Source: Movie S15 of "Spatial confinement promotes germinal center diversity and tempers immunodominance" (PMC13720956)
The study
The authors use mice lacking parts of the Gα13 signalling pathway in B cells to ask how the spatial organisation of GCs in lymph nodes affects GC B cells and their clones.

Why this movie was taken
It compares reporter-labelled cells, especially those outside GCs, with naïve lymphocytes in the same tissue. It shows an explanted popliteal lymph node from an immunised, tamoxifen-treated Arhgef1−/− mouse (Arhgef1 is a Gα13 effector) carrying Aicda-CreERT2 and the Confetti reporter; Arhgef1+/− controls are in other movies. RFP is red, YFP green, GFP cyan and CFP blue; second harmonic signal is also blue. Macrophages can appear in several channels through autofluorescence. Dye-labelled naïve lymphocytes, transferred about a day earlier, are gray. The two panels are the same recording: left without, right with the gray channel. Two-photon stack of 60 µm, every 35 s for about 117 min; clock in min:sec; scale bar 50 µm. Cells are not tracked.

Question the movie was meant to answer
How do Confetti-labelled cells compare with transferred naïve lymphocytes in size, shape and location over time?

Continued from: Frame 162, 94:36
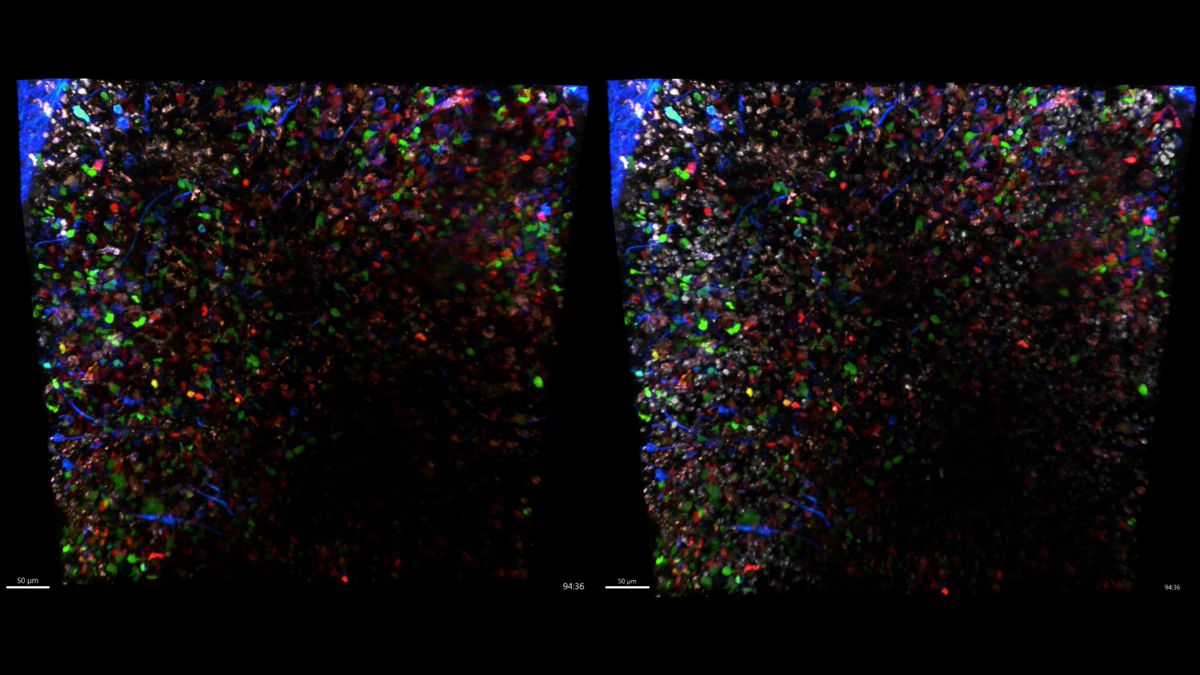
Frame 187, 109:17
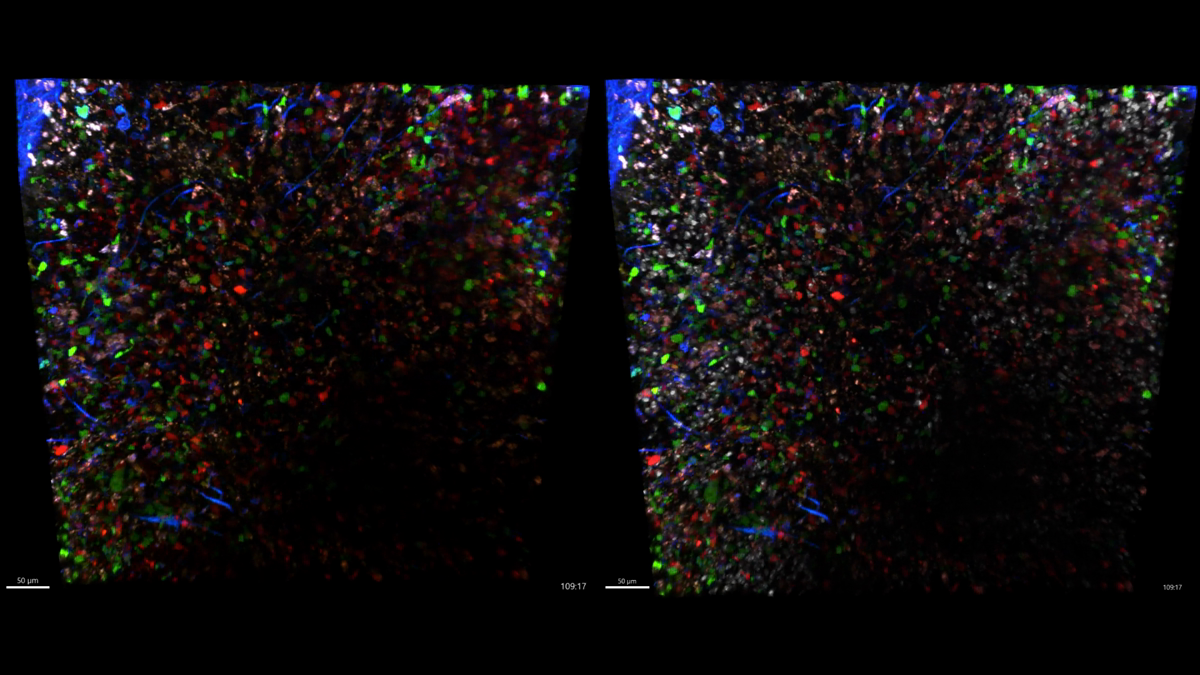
The activated B cells keep extending and retracting in the cluster region, whose outlines are now too blurred to judge persistence or dispersal. YFP cells beside a short collagen fibre spread into broad, branched outlines by 102:14, then look elongated and compact again by 106:56. That fibre and a multichannel macrophage hold their places, so the cells' own reshaping explains this better than drift, although crowding prevents tracing individuals.

Near the tissue edge, a cell bright for both RFP and YFP switches from probing to migrating. Until about 103 min it alternates between compact and branched with little net travel; it then advances roughly 25 µm in under five minutes, about 5 µm per minute, with a rounded front and a long thin tail behind, the polarised shape of a crawling lymphocyte dragging its rear. It thins out of view by about 108 min. Two recombined Confetti alleles in one B cell would give this double label, which makes a phagocyte less likely but not excluded.

Beneath the capsule, an RFP cell and the lobed YFP group stay in contact for about ten minutes, then fade. The GFP-bright cell stays parked and becomes more compact. The long-watched round YFP cell fades out in place, probably below or above the imaged depth. Two large RFP cells come into view late, apart from each other, probably from another depth. Naïve lymphocytes remain smaller, mostly round and intermingled.

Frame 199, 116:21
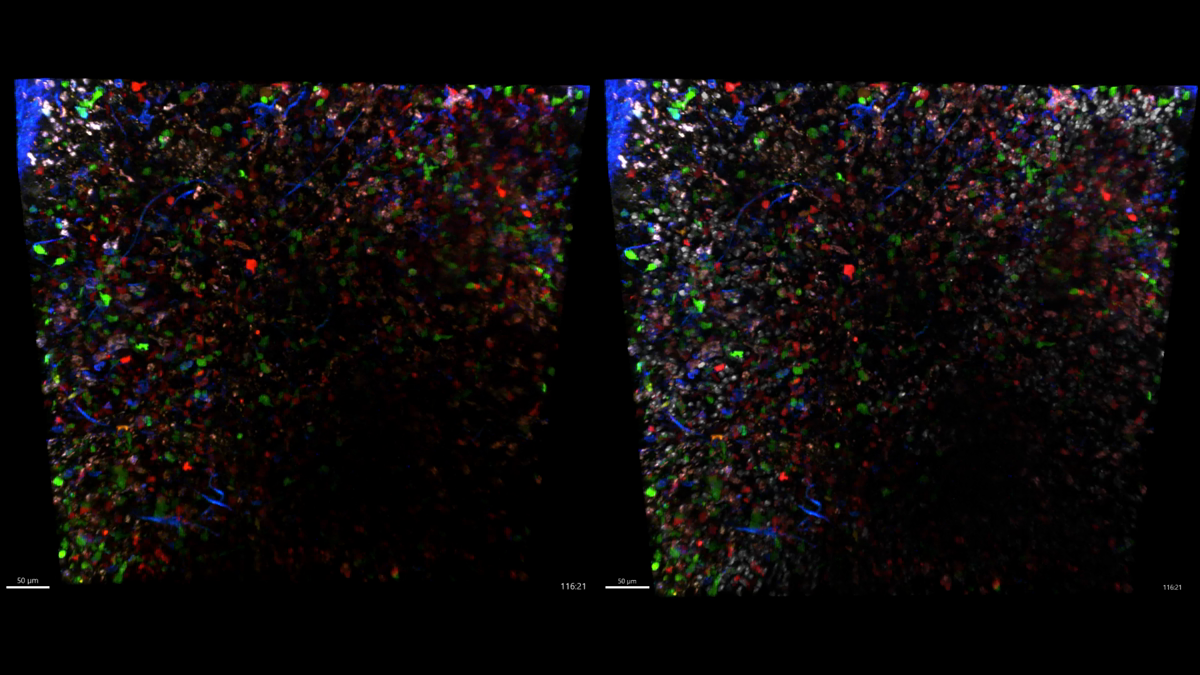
The activated B cells still combine travel with reshaping in place as the two hours end. One large RFP cell in the deeper tissue near the naïve-rich follicle moves roughly 30 µm in seven minutes while nearby collagen barely shifts. It starts flattened, pushes out two arms that make it a horseshoe by 111:38, brushes against a dimmer RFP cell, then withdraws one arm and moves off as a single compact, angular body. The dimmer cell does not vanish into it: it passes alongside and slips away in the opposite direction, still visible about 20 to 30 µm behind at 115 min. Extending two fronts and then keeping one is how a crawling leukocyte commonly chooses a path, here probably around an obstacle or neighbour. Two cells are present before and after the contact, so it is neither fusion nor division.

YFP cells mostly remodel on the spot. One at the tissue edge goes from compact to a thin streak by about 112 to 114 min and is compact again by 115:10, probably protrusion then retraction.

Naïve lymphocytes remain smaller, mostly round and intermingled. Labelled cells are thus larger and more varied in shape, inside and outside the cluster region. The clusters no longer stand out as they did at the start, but the capsule has receded in view, so drift in imaged depth can explain this as well as dispersal, and without tracks or the control this movie alone cannot attribute the spread of labelled cells to Arhgef1 loss.

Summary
In the lymph node, activated B cells normally form confined germinal centers while naïve lymphocytes recirculate around them. In wild-type B cells, S1PR2–Gα13–Arhgef1–RhoA signalling restrains migration; losing Arhgef1 should weaken this confinement. At 0:00, mixed Confetti cells crowd beneath the capsule, and many others already lie in deeper tissue. Over two hours, labelled cells exchange neighbours, extend and retract, probably through actomyosin contraction. One large RFP cell squeezes through packed naïve cells (12–17 min), another crawls about 50 µm in six minutes toward a cluster and turns back (21–27 min), and a third migrates about 50 µm through deep tissue (65–78 min), while a YFP cell beside the capsule stays put for over an hour. One YFP cell divides between 38:46 and about 42:20. Two large RFP cells converge, touch and separate (50:32–65:13).

The capsule-side clusters are distinct at 0:00 but blurred and sparser by 94:36 and 116:21. Capsular collagen in view shrinks to about a fifth over the same time and fibres change, so the imaged depth has probably drifted; bleaching may contribute. Neither persistence nor dispersal of the clusters can be established.

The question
The movie answers partly. Confetti cells are larger on average than transferred naïve lymphocytes: rough outlines give median widths near 8 µm for RFP and 7 µm for YFP cells, against about 6 µm, and the largest blasts reach 14 µm (0:00, 21:09, 35:51). The ranges overlap. Labelled shapes run from round to lobed, branched or streaked (50:32, 94:36, 116:21), whereas naïve cells look mostly round with occasional elongation; average elongation hardly differs, though packing makes naïve outlines hard to separate. Both populations intermingle at cluster edges, and labelled cells also occupy naïve-rich and deeper tissue from the start. Size differs most clearly; location over time is least secure, because of drift and untracked cells. Brightness favours noticing large cells. In a companion Arhgef1+/− node (Movie S13) the germinal center stays sharply bounded with naïve cells mainly around it, which fits a role for Arhgef1, but one node of each kind cannot prove it.

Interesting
1. A YFP cell rounds by about 26 min, elongates, pinches and becomes two touching bodies (38:46–42:20), which respread and crawl but stay within about 20 µm for the next twenty minutes. Cells therefore still complete mitosis in the explant. Confidence is high for division, moderate for the daughters' later paths. A chromatin reporter with 3D tracking, or EdU and phospho-histone H3 staining, would show how common this is.

2. Large labelled cells outside clusters range from stationary to about 8 µm per minute; some squeeze through narrow gaps or extend two arms before choosing one (108–116 min). They could be plasmablasts, displaced germinal center cells or memory precursors. Variation is fairly certain, identity is not. Staining the same node for CD138, GL7, BCL6 and IgD after imaging, with tracking against controls, would separate these.

3. A GFP-bright, branched cell beneath the capsule travels about 65 µm, turns, travels about as far again and then parks (about 65–90 min). Confetti GFP is nuclear, YFP cytoplasmic and CFP membrane-bound [PMC6900974]; signal in its processes and a bluer rim fit a B cell with YFP and CFP from two alleles, or a migrating autofluorescent phagocyte. Confidence is low. Spectral imaging, a Confetti-negative node, and CD169, CD11c and B220 staining would identify it.

